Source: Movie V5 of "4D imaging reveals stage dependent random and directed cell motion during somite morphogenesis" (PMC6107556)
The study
The authors film living somites in explants from about 2-day-old (HH14/15) transgenic chick embryos by two-photon microscopy, and measure cell number, cell size, division, tissue shape change and cell movement at early, mid and late somite stages. Explants keep the flanking tissues (including neural tube, notochord, surface ectoderm and endoderm) and are set in agarose medium at 37 °C.

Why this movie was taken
It is part of the comparison of how somite morphology changes over time at different stages and depths. It shows one mid-stage somite (SIV–SVI, defined as dissociated ventrally with the dorsomedial lip of the dermomyotome forming), untreated, as a single optical slice 100 µm deep; Movie V4 is the 80 µm slice. All cells express membrane-bound GFP (greyscale, outlines cells). Single panel, 9 frames; stacks were taken at 20 min intervals, but no clock is printed. Scale bar value is not stated for the movie; the stated 250 nm pixels would make it about 20 µm. Orientation is not labelled.

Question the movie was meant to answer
How, and how much, do tissue shape and cell arrangement change at this depth of a mid-stage somite during imaging?

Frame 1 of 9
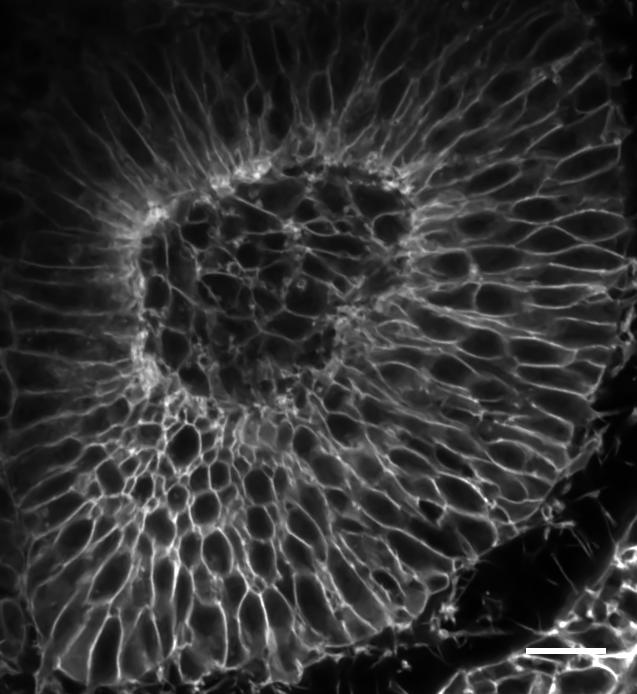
The somite is a ball of epithelium around a core of loose cells, the somitocoel. Its wall cells are polarised: narrow apical ends, joined by cadherin-based junctions in other work, face the core, while basal ends rest on matrix outside. Nuclei sit at different heights, and in such pseudostratified epithelia cells round up apically to divide. Signals from notochord, neural tube and surface ectoderm normally drive the ventral wall to dissociate into sclerotome, while the dorsal wall persists as dermomyotome. The movie asks how far shape and cell arrangement change at this depth as that remodelling proceeds.

Although this stage is defined by ventral dissociation, the wall here still encloses the core, so this plane retains epithelial organisation. Membrane GFP outlines long, radially aligned cells, and is brightest where their crowded apices meet the core. The core cells are irregular and mesenchyme-like. On one side, the wall cells appear as small polygons near the core, probably cut across their long axis, though local loss of radial order is possible. A large rounded cell close to the apical surface there may be preparing to divide. Fine processes cross the gap between the basal surface and a neighbouring tissue of uncertain identity.

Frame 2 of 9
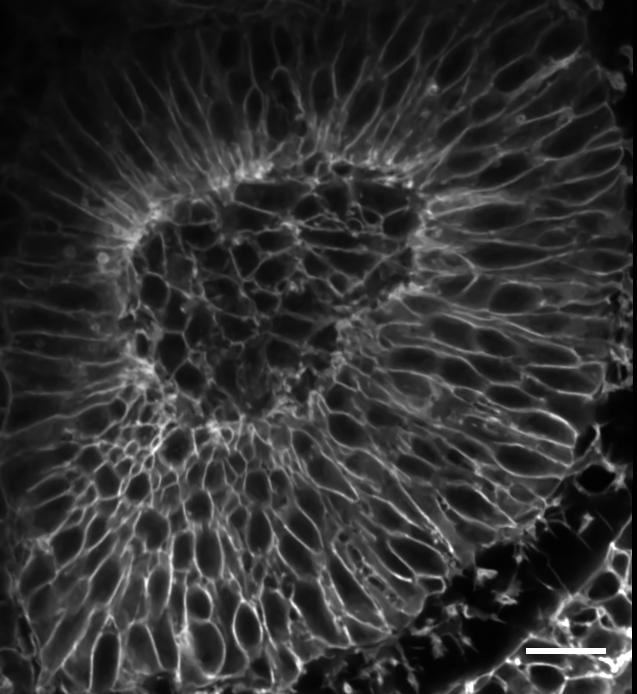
The epithelial wall holds its architecture while the whole cross-section spreads slightly: cells stay radially aligned around the core, their apices still bright, but outlines on opposite sides of the core have moved apart by about 3 µm, a few per cent of the somite's width. Features of the core and wall otherwise keep the appearance of the same depth, so this is more likely real in-plane spreading, by growth, swelling or flattening of the explant, than a deeper slice; the movie does not report which. There is no sign of the ventral-type dissociation. Individual outlines also bulge at new heights, as expected if nuclei travel along the apicobasal axis.

Outside the basal surface, a thin-walled, cell-like profile now lies against the somite and more membrane fragments and processes occupy the gap. These are probably parts of motile cells, perhaps neural crest or endothelial, moving through the matrix, or extensions entering the plane; membrane GFP cannot identify them. The large juxta-apical cell noted earlier is slightly smaller and still undivided, so whether it is preparing for mitosis remains open.

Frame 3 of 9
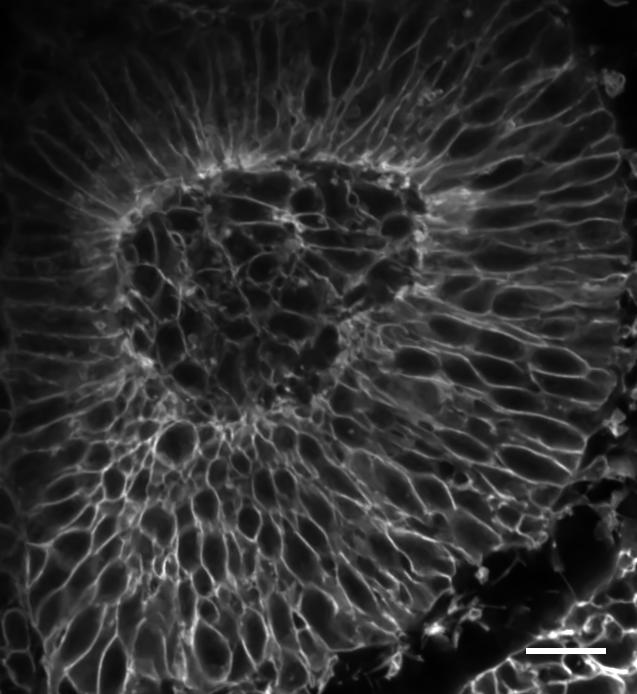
The core spreads further while the outer wall barely moves, so the inner wall is being displaced toward its own basal side. Core cells look more stretched, with thin strands between dark spaces that could be cell interiors or matrix. A uniform shift in depth would not fit as well as true in-plane expansion of the core, although its cause, whether growth, fluid or relaxation of the explant, is not reported here.

The wall stays epithelial. Next to the core, on the side with small polygonal profiles, the large juxta-apical cell has widened to about 11 µm and become nearly circular. This fits apical rounding before division, although a different cut could also widen its outline, and no daughters are visible.

Outside the basal surface, the thin-walled profile has given way to a differently shaped, process-bearing one, and the fragments have rearranged. Such rapid turnover suggests motile protrusions, probably from migratory cells. Nearby, small profiles cluster at the basal edge, probably obliquely cut basal ends; radial alignment elsewhere argues against wall dissociation.

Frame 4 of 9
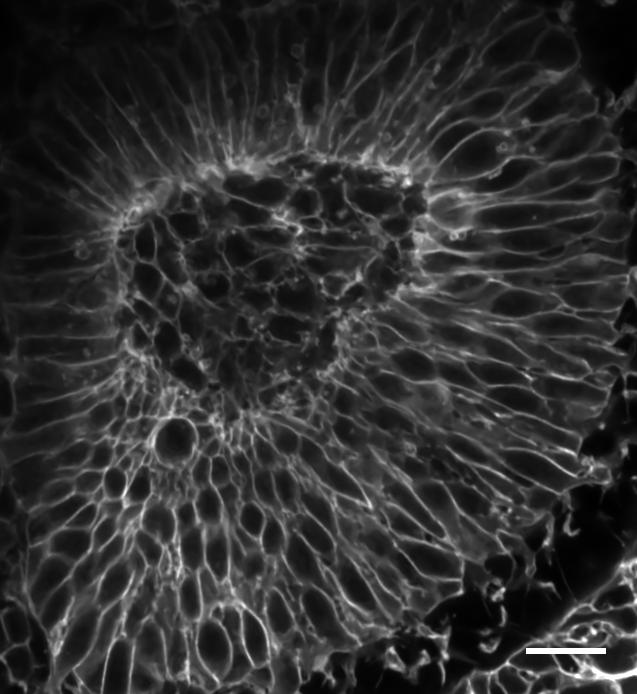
The rounded wall cell beside the core is still there one interval later, slightly larger and more nearly circular, with a smooth, taut outline. That persistence favours mitotic rounding, in which cortical tension and osmotic swelling typically make a cell spherical, over a passing nuclear bulge, but no cleavage furrow or daughters are visible. Elsewhere at the apical surface, a second rounded profile now appears where there was only a hazy membrane patch; it could be another cell rounding up, or one cut near its cap.

The core has not widened clearly this time, which weakens the case for steady expansion. Its cells have changed outline but remain enclosed by a continuous apical border.

At the basal surface, the cluster of small profiles has become a few irregular pieces, and more short processes hang into the gap, some seemingly continuous with wall cells. Some of what I attributed to migratory cells may therefore be basal protrusions of the somite itself. The wall remains radial, without dissociation.

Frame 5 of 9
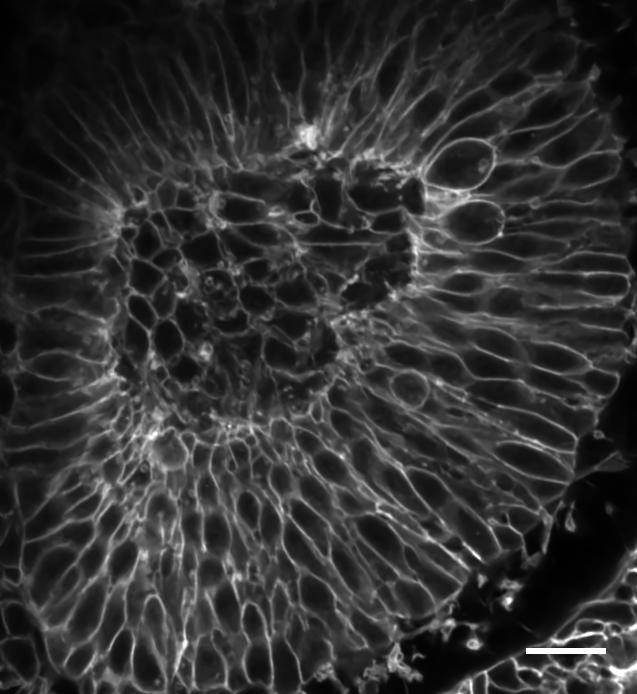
Wall cells are rounding up at the apical surface in more than one place, the pattern expected of a proliferating pseudostratified epithelium. The second rounded profile, hazy last time, is now a large oval cell about 13 µm across. Its neighbour, previously a long bulge, has become a still bigger, taut ovoid, also close to the core. Both are probably entering mitosis; each lies where a separate profile already was, so they need not be sister cells.

Much else in this interval reads as the plane cutting a few micrometres deeper into the somite, because core, wall and the tissue across the gap change together: an intensely bright apical knot comes into view, core cells appear as better-defined polygons, and outlines near the core become longer and more radial where small polygons lay. The earlier sphere has shrunk to a hazy disc, as when only its cap remains in the slice, so leaving the plane is a likelier fate than an unseen division. The radial outlines favour oblique sectioning over lost order. At the basal surface, the border is smoother and the gap holds fewer processes, from retraction or the new depth. The core stays enclosed by the wall.

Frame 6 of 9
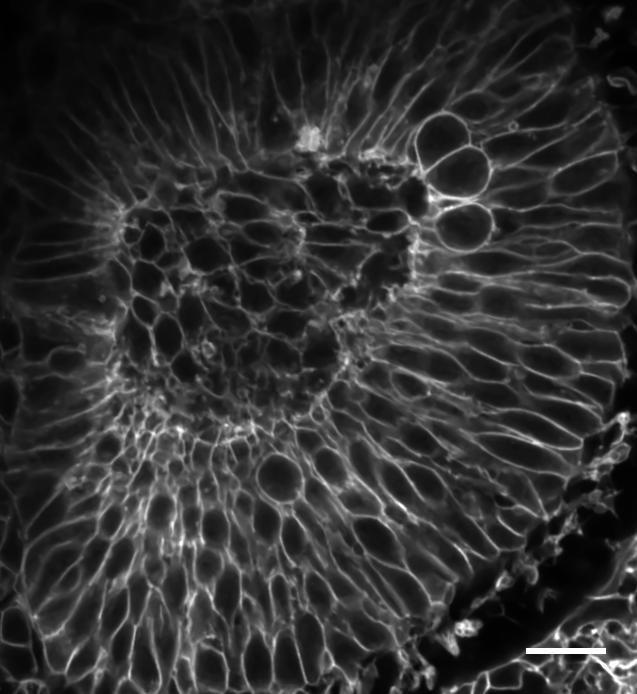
A second large cell has rounded up beside the bigger ovoid, so the epithelium now packs two mitosis-like cells together across a single taut membrane at the apical surface. They look like a planar daughter pair, but at about 13 and 14 µm across they would together hold roughly one and a half times the volume of the single ovoid seen before. Division partitions a cell's volume rather than adding to it, so two neighbours rounding together is more likely, the new one probably entering from outside the plane. The other, separate oval has become nearly circular, strengthening the case for mitotic rounding, and another sphere, about 12 µm, has appeared near the core elsewhere in the wall. The earlier hazy disc has gone without traceable daughters.

Along the basal surface, a broken chain of processes and small cell-like pieces now fills much of the previously emptier gap, some touching basal ends. This reversal argues against lasting retraction; motile cells or protrusions probably moved in, though a depth shift could contribute. Wall cells stay radial around an enclosed core of similar size.

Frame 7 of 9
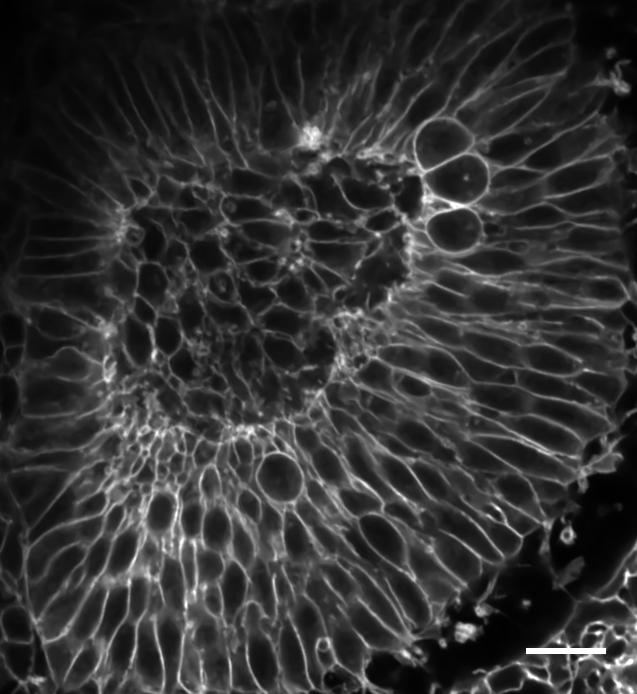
The rounded wall cells stay at the apical surface for another interval, so the epithelium is holding several cells in a mitosis-like state without visibly completing a division. The pressed pair remains large, at about 13 and 14 µm across, and shows no sign of elongating back into the wall as newly formed daughters would be expected to do, which supports two neighbours rounding up together. The ovoid beside them is slightly smaller and closer to the core, and the separate sphere elsewhere persists at about 12 µm; none shows a furrow.

Outside the basal surface, the chain of processes has largely cleared, leaving scattered pieces and a thin membrane strand that reaches from the somite toward the neighbouring tissue. This reversal fits rapidly turning-over protrusions or motile cells, though a depth shift could contribute. The wall's basal ends form a clearer, rounded border. The core is similar in size and still enclosed, so local cell reshaping continues within a stable epithelium.

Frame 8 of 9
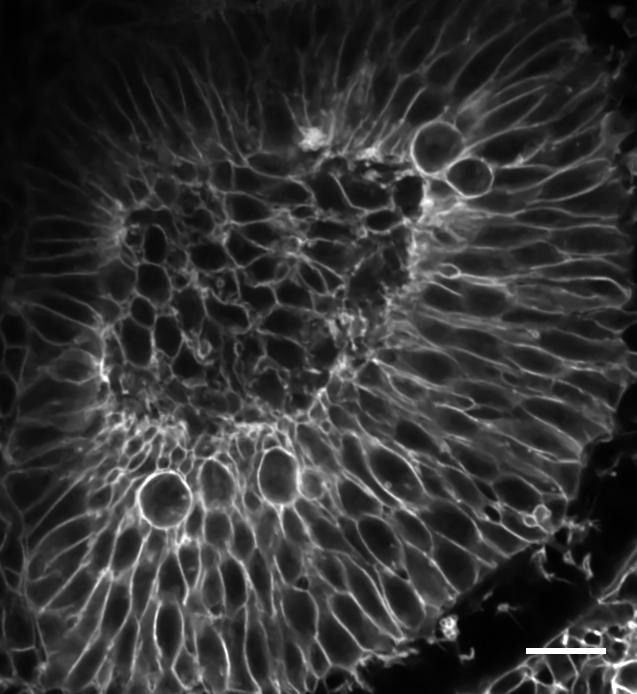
Wall cells keep entering and leaving the rounded state, so mitotic rounding seems to turn over from cell to cell within an intact epithelium. A narrow oval cell has swollen from about 10 to nearly 14 µm across and moved about 4 µm toward the core as a taut sphere, probably rounding up for division, although narrow apical profiles still separate it from the core in this plane. The nearby sphere is still whole but has stretched radially, and a small round profile now presses against its flank under thick membrane; its area has not fallen, so a neighbour's cap is likelier than a daughter. Of the pressed pair, one member remains large while the other drops from about 14 to 11 µm, the size expected if it had halved its volume in dividing, but no sister is visible and a shallower cut would fit too. The ovoid beside them has given way to hazy membrane without clear daughters.

Basally, the scalloped border has become flatter, and small ring-like membrane profiles lie among the basal ends, perhaps blebs, cell fragments or cross-cut protrusions. The gap's processes have rearranged again. Radial order and the enclosed core persist, without visible dissociation.

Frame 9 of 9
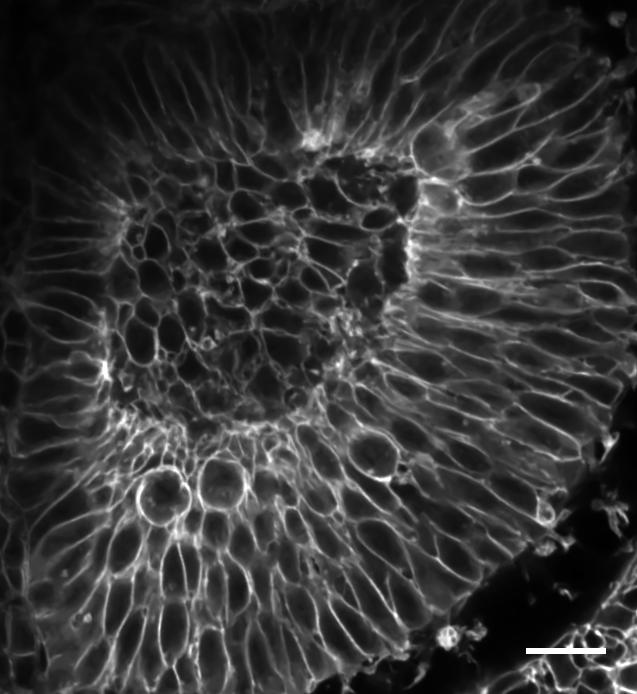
One rounded cell may be starting to divide or bleb: the taut sphere now carries two opposed indentations that set off a shallow lobe on the side facing its neighbour. Paired notches are what an ingressing cleavage furrow looks like in section, but they sit well off the cell's middle, so a large cortical bleb, or a furrow cut obliquely, fits as well; no separate daughters have formed. The narrow oval beside it has swollen into a second sphere, and another, about 12 µm across, has appeared in the wall where only elongated profiles lay, with thickened membrane on its basal side, perhaps folded or gathered as the cell rounds. These probably reflect mitotic rounding. The stretched oval has lost its clear outline, and both members of the pressed pair are now hazy, as expected near a cell's cap, so their fate is unresolved.

Basally, one ring-like profile sits at the wall's edge, and tufted processes have regrouped in the gap, again suggesting rapid protrusion turnover. Across the movie, the enclosed core and radial wall persist, so change at this depth is mainly local cell reshaping, without visible dissociation.

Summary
At this depth, the somite is a pseudostratified epithelium: radially aligned cells point crowded apices at an enclosed core of loose cells and rest their bases on a matrix-filled gap. If each frame is one 20-min stack, the movie spans about 160 min. From 0 to 40 min (frames 1–3) the section spread in its own plane, first as a whole and then mainly around the core, which fits best as roughly 8% linear expansion at constant depth. From 80 min (frame 5) the plane cut progressively deeper into the somite, by about 7–9 µm by the end, while the in-plane spreading largely relaxed. Wall cells rounded near the core, first one cell at 40–60 min, then a neighbouring group at 80–120 min (frames 5–7), then others by 160 min. At 12–14 µm across, mitotic rounding is the likeliest explanation. No daughter pair was resolved here; one sphere in frame 9 shows paired indentations, a possible furrow or bleb. Basal processes rearranged throughout. The wall stayed radial, with no dissociation visible.

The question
The movie answers this partly. The core profile ends roughly a tenth wider in both directions than it began, but most of that final difference matches what deeper planes of the same somite looked like at the start; only the early spreading is better explained by a change of tissue shape. The indented basal border straightens and lies several micrometres farther out in places, while the tissue across the gap recedes, which the deeper plane could also produce. The 80 µm slice shows a similar shift, so movement of the whole somite relative to the focal plane is likelier than local remodelling. Cell arrangement changes locally: wall cells swell, round up and lose their rounded profiles (frames 3–9). The change from polygonal to radial profiles and the more compact core cells from frame 5 largely follow depth. One slice cannot follow whole cells or measure neighbour exchange.

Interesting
Rounded cells occur beside one another, with three touching or nearly touching in frames 6–7 and two adjacent in frame 9. The tight pair of frames 6–7 is too large to be daughters of the single ovoid before it. In the 80 µm slice, a rounded cell persisted for at least 40 min, then gave way between frames 7 and 8 to two smaller adjacent cells of about 10–11 µm, so at least some rounded cells in this region do divide. Neighbouring mitoses could be coordinated or coincidental, or imaging could have lengthened them: strong illumination prolongs mitosis in cultured human cells (PMC10620154). Histone imaging every 2–3 min, plus phospho-histone H3 staining of unimaged controls, would test this.

The core spreads within the first 40 min and then largely relaxes. This could be growth, fluid uptake, or the explant settling after mounting; its reversal makes steady growth the least likely. Confidence is moderate. Tracking whole stacks with fixed beads in the agarose would separate tissue strain from stage and mounting drift. The apical band breaking into fewer bright patches needs no junctional remodelling, since deeper planes already looked like this at the start.

Membrane processes in the basal gap rearrange between nearly all frames. They could be somite protrusions sampling matrix, migratory cells or debris. Turnover is likely, its source unknown. Somite-only electroporation, with HNK-1 and endothelial staining, would identify it.

